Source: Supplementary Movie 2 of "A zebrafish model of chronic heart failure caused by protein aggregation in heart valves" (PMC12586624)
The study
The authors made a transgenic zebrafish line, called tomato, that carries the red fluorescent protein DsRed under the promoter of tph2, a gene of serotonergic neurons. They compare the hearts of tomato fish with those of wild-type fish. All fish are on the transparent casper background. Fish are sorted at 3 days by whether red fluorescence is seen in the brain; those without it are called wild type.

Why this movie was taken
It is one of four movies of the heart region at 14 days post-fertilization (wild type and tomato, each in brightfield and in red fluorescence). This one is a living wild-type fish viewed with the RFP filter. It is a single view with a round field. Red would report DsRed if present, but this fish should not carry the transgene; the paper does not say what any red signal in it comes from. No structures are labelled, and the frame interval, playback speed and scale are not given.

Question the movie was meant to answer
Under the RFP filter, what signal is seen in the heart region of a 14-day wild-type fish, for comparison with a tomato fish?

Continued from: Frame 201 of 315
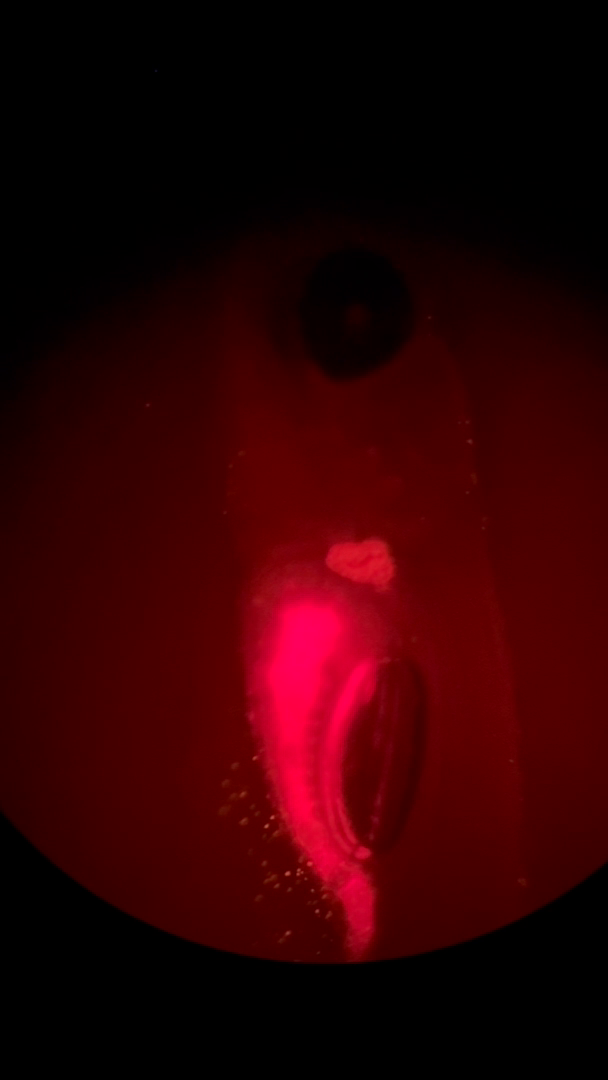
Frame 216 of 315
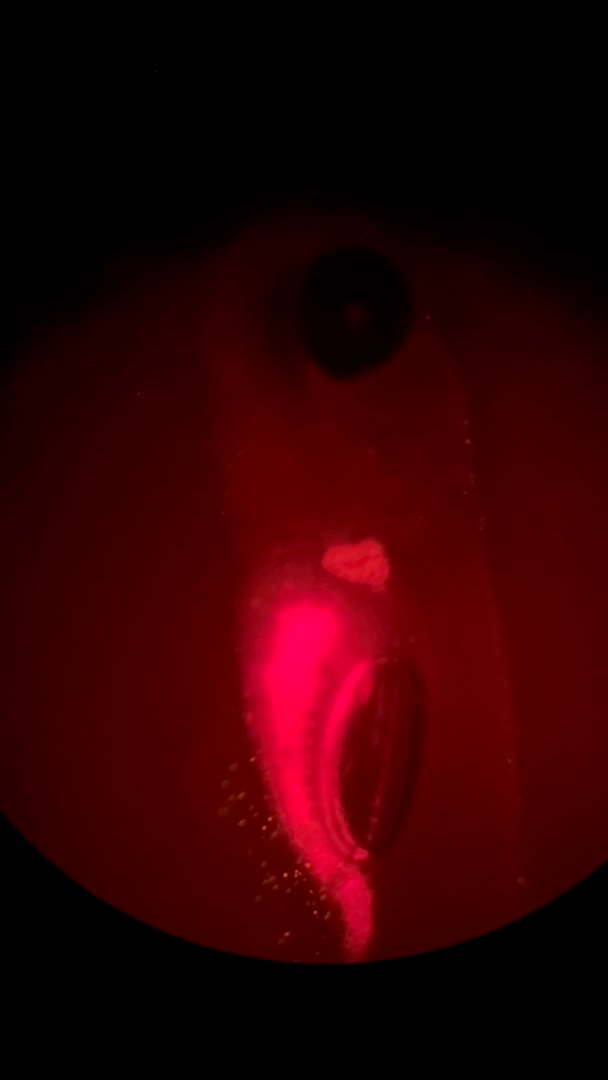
The larva makes two strong breathing strokes, near frames 202 and 214, and the interval ends just after the second. The throat floor has dropped: the dim margin beside the eye sits farther out and the nearest specks have softened, while the eye stays almost in place. A changing glow around the head contributes to this look, but the repeated timing with the clump's jolts supports a real stroke.

In each stroke the granular clump is tugged toward the back and then jolted toward the belly within two or three frames. The front of the gut moves the same way by nearly as much, and the swim bladder and back skin by far less. The clump keeps its shape, so it is carried with the front of the gut and the tissue behind the gills and does not contract on its own. Spacings of roughly a dozen frames suit breathing; a wild-type heart in the companion brightfield movie beats faster and more evenly, about every nine frames.

The intestine shows no travelling constriction, and the specks beside it hold their pattern. The heart region remains haze without chambers, so this wild-type fish still shows no distinct cardiac red signal.

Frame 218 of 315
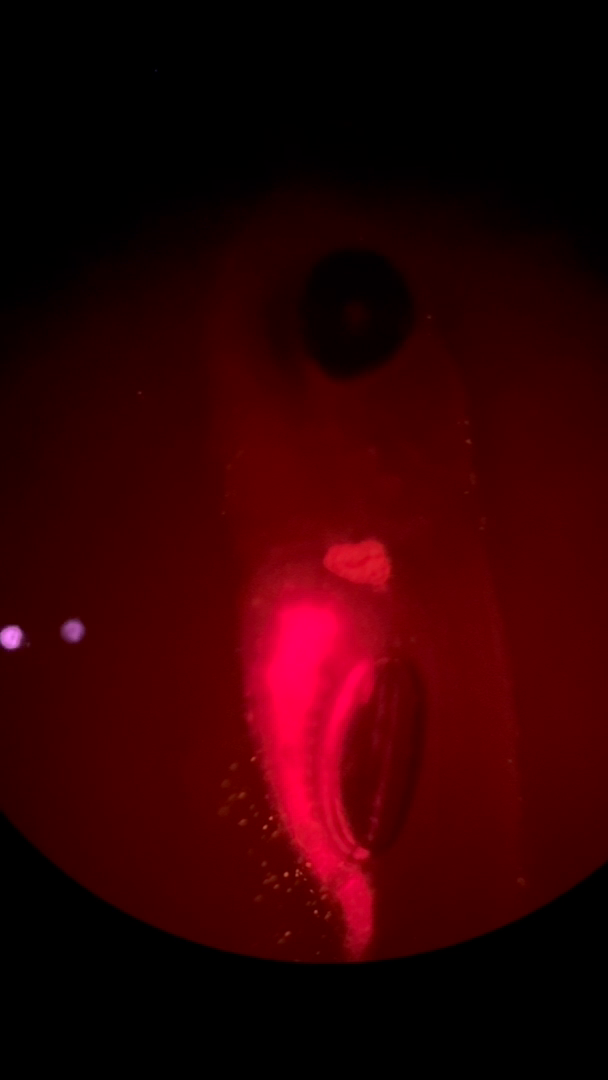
The larva is between breathing strokes. The granular clump begins to recoil toward the back after its bellyward jolt, and the front of the gut recoils with it by about the same small amount. The eye and swim bladder keep their places once a slight shift of the whole view is allowed for. The clump keeps its outline, so it is carried with the tissue around it, and there is still no sign that it fills and empties like a chamber.

The intestine sends no constriction along its contents in this short time. The throat-floor specks are still dim and blurred, as they have been after earlier strokes. The change in glow around the head reaches the water too, so it is not a tissue response. The heart region remains haze without a chamber outline. The paired stray-light spots return for one frame and add nothing to the wild-type signal.

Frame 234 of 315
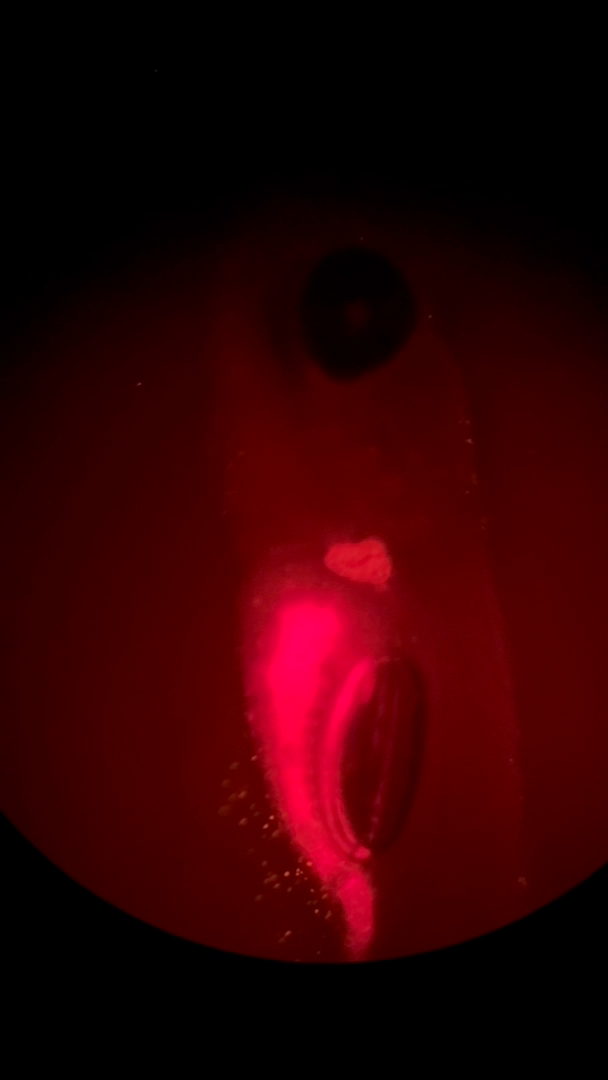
The larva breathes once more, with a stroke near frame 227. The granular clump and front of the gut jolt toward the belly and have recoiled by the end, so comparing only the first and last views would make the fish look still. The throat-floor specks stay faint but swing headward and then tailward around the jolt, as in earlier strokes. The clump returns to nearly the same position and outline.

No contraction travels along the gut wall. The gut contents keep the same taper and scalloped border, and the specks beside the rear gut hold their pattern, as expected of cells or debris fixed to the skin or fin fold.

The particle beyond the throat creeps farther toward the head and does not follow the strokes, which supports its being carried in the water and not attached to the fish. The heart region is still haze with no chamber outline, so the wild-type heart continues to show no distinct red signal, and its beat remains unreadable here.

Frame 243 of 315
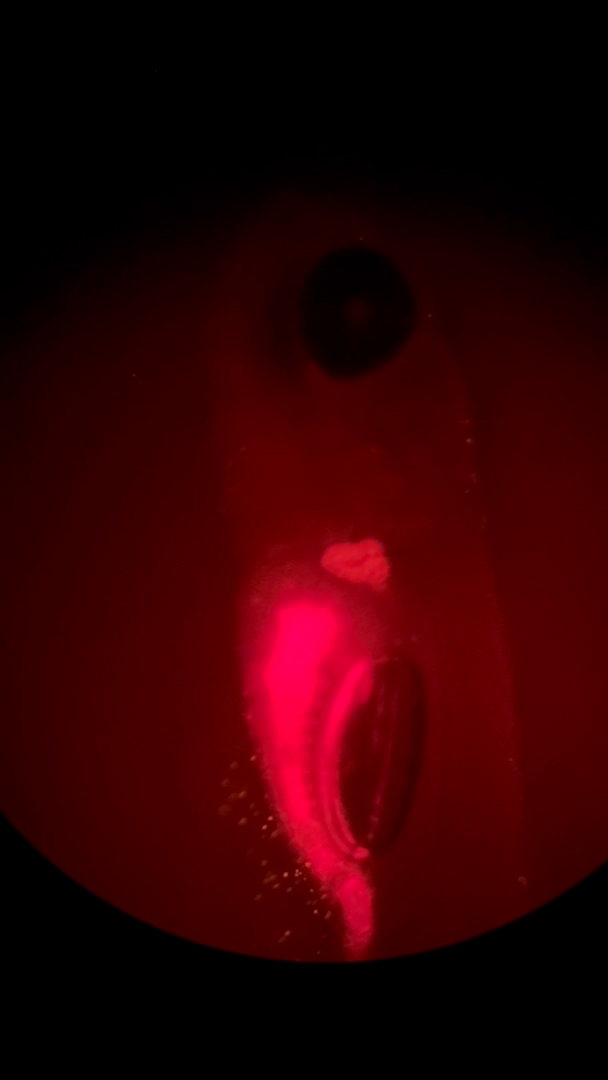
The larva makes another breathing stroke, late and quickly. The granular clump and the front of the gut creep toward the back for most of the interval, then jolt toward the belly over the last two frames. The eye, swim bladder and back skin move much less, so whole-body drift does not explain it. The throat-floor specks reach their headward position just before the jolt, so the floor was raised and is now dropping. The dim margin beside the eye may already sit a little farther out, though its edge is blurred by changing glow.

This is the same slow tug and fast release as in the earlier strokes, about 15 frames after the last one. The pharynx and gill floor are therefore probably pulling on the front of the gut as they rise and letting go as they drop. The neighbouring heart is a poor fit, because the strokes are widely and unevenly spaced.

The clump keeps its outline, so it still does not behave like a filling chamber. The gut wall sends no constriction along its contents, and the heart region remains haze without a distinct red signal.

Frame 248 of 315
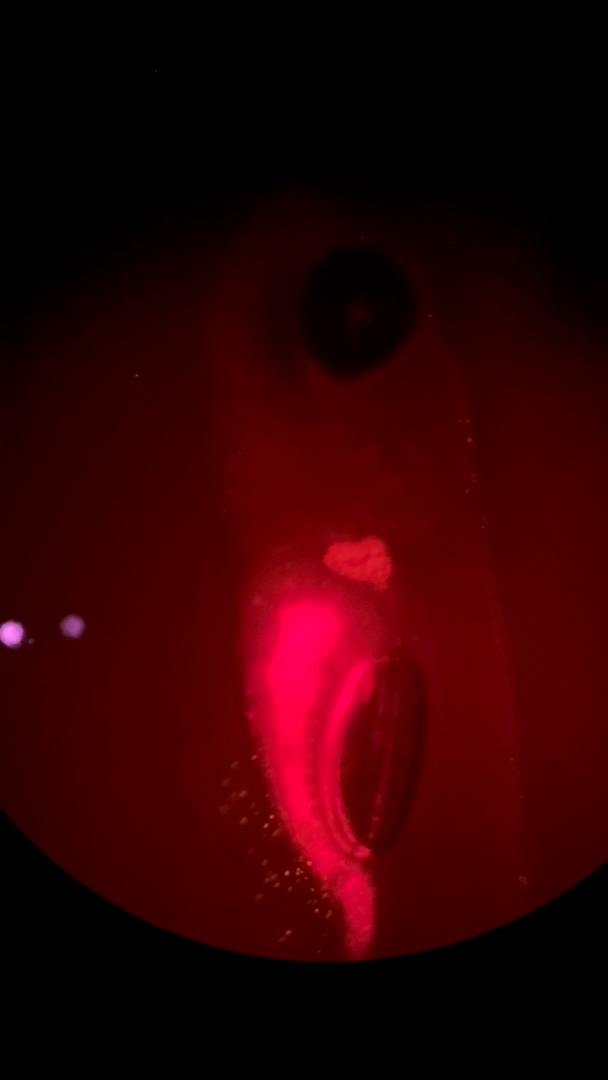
The granular clump moves back toward the back of the fish, recoiling from the bellyward jolt in the last note. The return begins within the first frame or so and then slows. The front of the gut column moves the same way, while the eye and swim bladder shift less. The clump therefore probably lies in, or is attached to, the tissue at the front of the gut behind the gills, and the movement is shared and not its own. Over these frames the throat-floor specks swing to their tailward position, so the floor is lowered and the recoil is the quiet half of the breathing cycle.

The clump keeps its outline, so it is still not filling like a chamber, and the gut sends no constriction along its contents. The heart region remains haze, with no distinct red signal. The paired spots outside the body reappear in the last frame only, again as stray light.

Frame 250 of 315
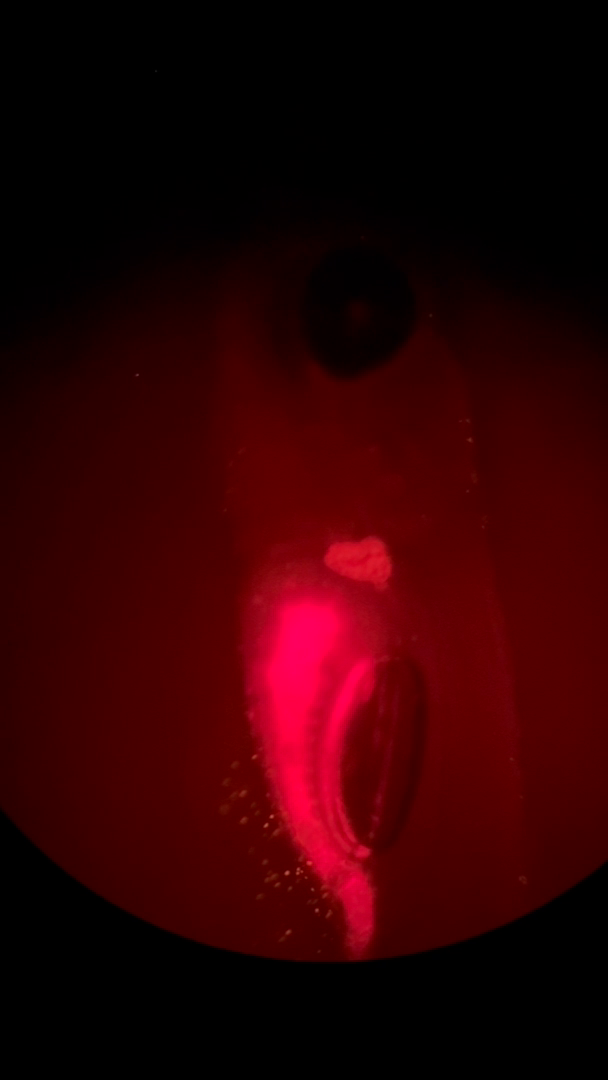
The larva is in the slow part of its breathing cycle. The granular clump and the front of the gut have nearly finished recoiling and stay together, and the throat-floor specks have just begun to creep headward again as the floor starts to rise. The change over two frames is tiny, as expected between strokes that come a dozen or more frames apart. A heartbeat driving the clump would probably rock it more often than this.

The gut wall sends no constriction along its contents. The faint glow around the snout dims slightly with the surrounding medium, as in earlier lighting flicker, so it is not a tissue response. The heart region remains haze with no chamber outline, and this wild-type heart still shows no distinct red signal. The paired stray-light spots vanish at once without any change in the fish.

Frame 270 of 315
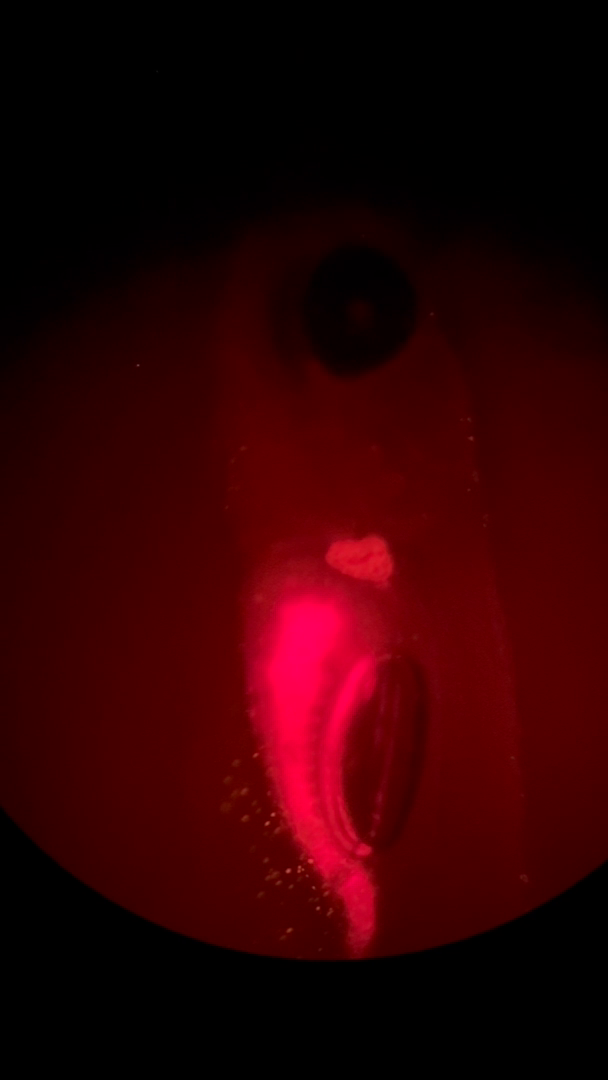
The larva breathes again, with a stroke near frame 257 whose jolt is among the strongest in the movie so far. The granular clump and front of the gut are thrown toward the belly within about two frames, by roughly four percent of the eye's diameter relative to the swim bladder, and then recoil. The throat-floor specks swing tailward until about frame 262 and creep headward again afterwards, so the floor is rising once more by the end. What remains when the first and last views are compared is a small shift toward the head and back shared by the whole fish; the field edge shares much of it, so it is largely camera movement.

The gut wall sends no constriction along its contents, which keep their taper and scalloped border. The belly specks hold their spacing, as expected of cells or debris fixed to the skin or fin fold, while the particle ahead of the throat creeps on toward the head and so is still best read as waterborne. The heart region remains diffuse haze, with no chamber or distinct red signal.

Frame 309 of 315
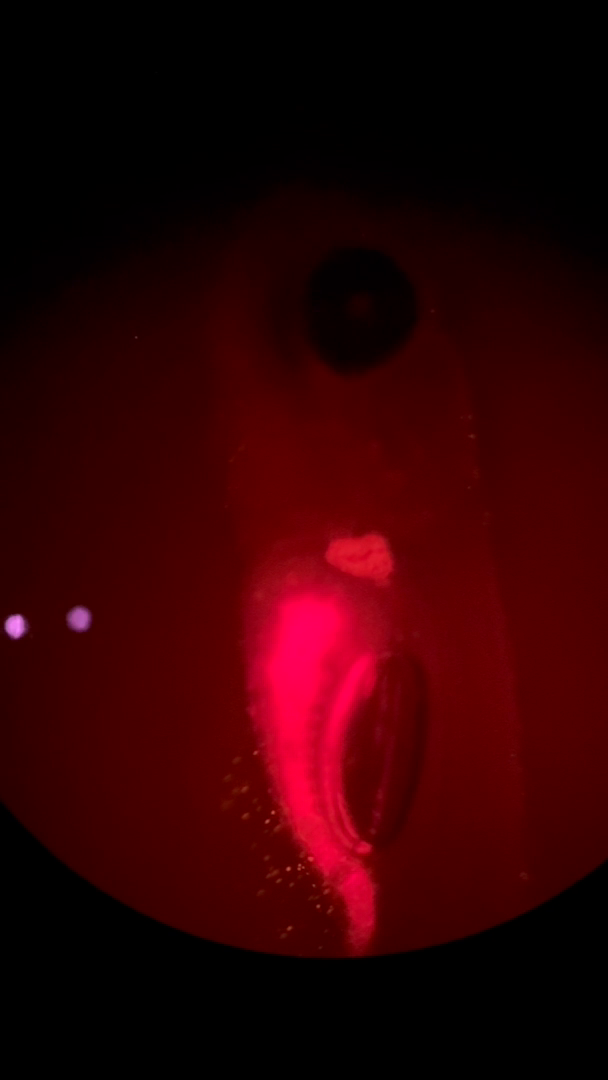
The larva makes three more breathing strokes, near frames 276, 288 and 303. Each jolts the granular clump and the front of the gut toward the belly, after which they recoil, and the swim bladder and eye take little part. The throat-floor specks move headward and back around these strokes but are fainter than early in the movie. The slow shift of the whole fish toward the head is partly shared by the field edge, so much of it is camera movement.

The intestine shows no peristaltic wave. The gut contents keep their taper and scalloped border, so they are shaken but not moved along. Much of the bulb is too bright for a small loss by bleaching to show. The clump keeps its creased outline, which argues against a beating chamber, and its identity remains open. The particle ahead of the throat creeps farther toward the head and remains best read as waterborne.

The heart region is still diffuse haze. Close to the end of the movie, this wild-type fish has shown strong red signal in its gut and clump but no distinct cardiac signal, so red in those places alone would not indicate DsRed in a tomato fish. The paired spots return without any tissue response, again as stray light.

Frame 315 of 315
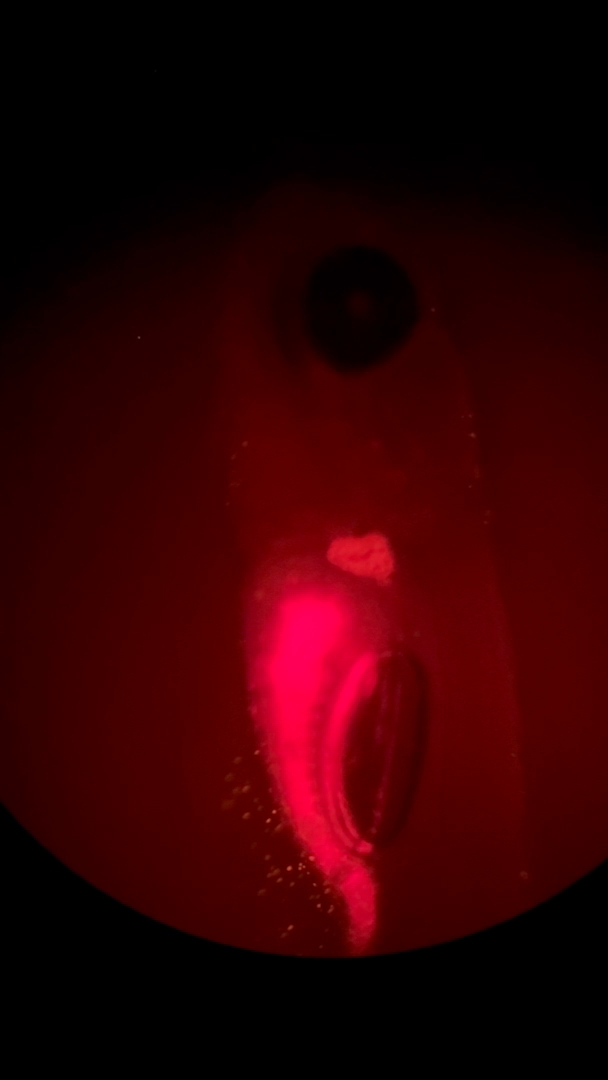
The larva ends the movie raising its throat floor for another breath. The floor specks brighten again and move headward and inward over the last few frames, and the granular clump and front of the gut drift together toward the back by about two percent of the eye's diameter, as they did before each earlier stroke. About 22 such strokes have occurred, one every 14 frames on average, at uneven spacing and strength. Breathing is the best reading; without a frame interval it cannot be given as a rate in time. The gut wall shows no constriction of its own.

The heart region remains diffuse haze to the end, and no part of it brightens and dims at a beat-like rhythm apart from the breathing, so this wild-type fish shows no distinct cardiac red signal. Weak steady autofluorescence hidden in the haze cannot be excluded. Its strong red comes from the gut, probably from food or other autofluorescent contents, and from the unidentified clump. For comparison with a tomato fish, the useful evidence would be signal confined to heart tissue and moving with its beat, above this background and under matched imaging settings.

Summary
At 14 days the larval heart, one atrium and one ventricle, pumps venous blood forward through the bulbus arteriosus to the gills. The gut stores and moves food, and buccal pumping drives water over the gills. Of these, only the breathing is visible as motion. About 22 times, every 9 to 19 frames (mean 14), the throat floor rises slowly and drops fast. As it drops, the granular clump and the front of the gut jolt toward the belly and recoil, by one to four percent of the eye's diameter relative to the swim bladder (for example near frames 24, 82, 152, 214, 257 and 303). The eye hardly moves, and a brightfield movie of a wild-type larva, probably this one, shows the same stroke at the throat margin. The intestine, widest at its front bulb, is shaken by each stroke but shows no travelling constriction of its own. Shared shifts, such as at frames 70–73 and the slow headward drift after 234, go largely with the field edge and are camera movement. The heart stays hidden in haze throughout. Real times are unknown.

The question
The movie answers it for a distinct signal. Under the RFP filter the heart region of this wild-type fish shows only diffuse haze from frame 1 to 315. In the brightfield movie the chambers lie between the gills and the gut, below the clump, and beat about every nine frames. Nothing in the matching region here outlines a chamber or pulses at such a rhythm; a pulsation of about half a percent of the local glow would have been detectable. In the tomato fish's RFP movie, by contrast, a compact bright spot just in front of the gut pulses regularly. Here, strong signal comes from the gut and the clump, with small specks along the belly and back. Since the fish should lack DsRed, these are probably food or tissue autofluorescence. Steady weak cardiac signal under the haze, and differences in exposure between the movies, cannot be excluded.

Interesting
The granular clump lies behind the gills, on the dorsal side of the front of the gut, above the heart. It moves with each breath but keeps its outline, so it is not a beating chamber. The gut's glowing core matches opaque contents in brightfield, but no such mass appears at the clump, and a clump in front of the swim bladder also glows in the tomato fish. This lowers my confidence that it is packed food; an autofluorescent organ is possible. Fasting, optical sections and spectra would separate these.

The gut keeps its bright contents without visible peristalsis. The recording may simply be too short: in 5-day larvae the bulb contracts about every 28 s [PMC11602112], and in another study contraction signals behind a bolus came about three minutes apart [PMC8821699]. Timed imaging would test motility, and fasting or a non-fluorescent diet would test whether food is the source.

The specks by the rear gut lie over the thin fin fold below the belly and hold their pattern, as fixed cells or debris would. Xanthophores, whose pteridines can fluoresce, are possible (low confidence, as brightfield shows no obvious pigment cells there). Rinsing, a xanthophore reporter, or fish lacking these cells would distinguish them from attached particles.

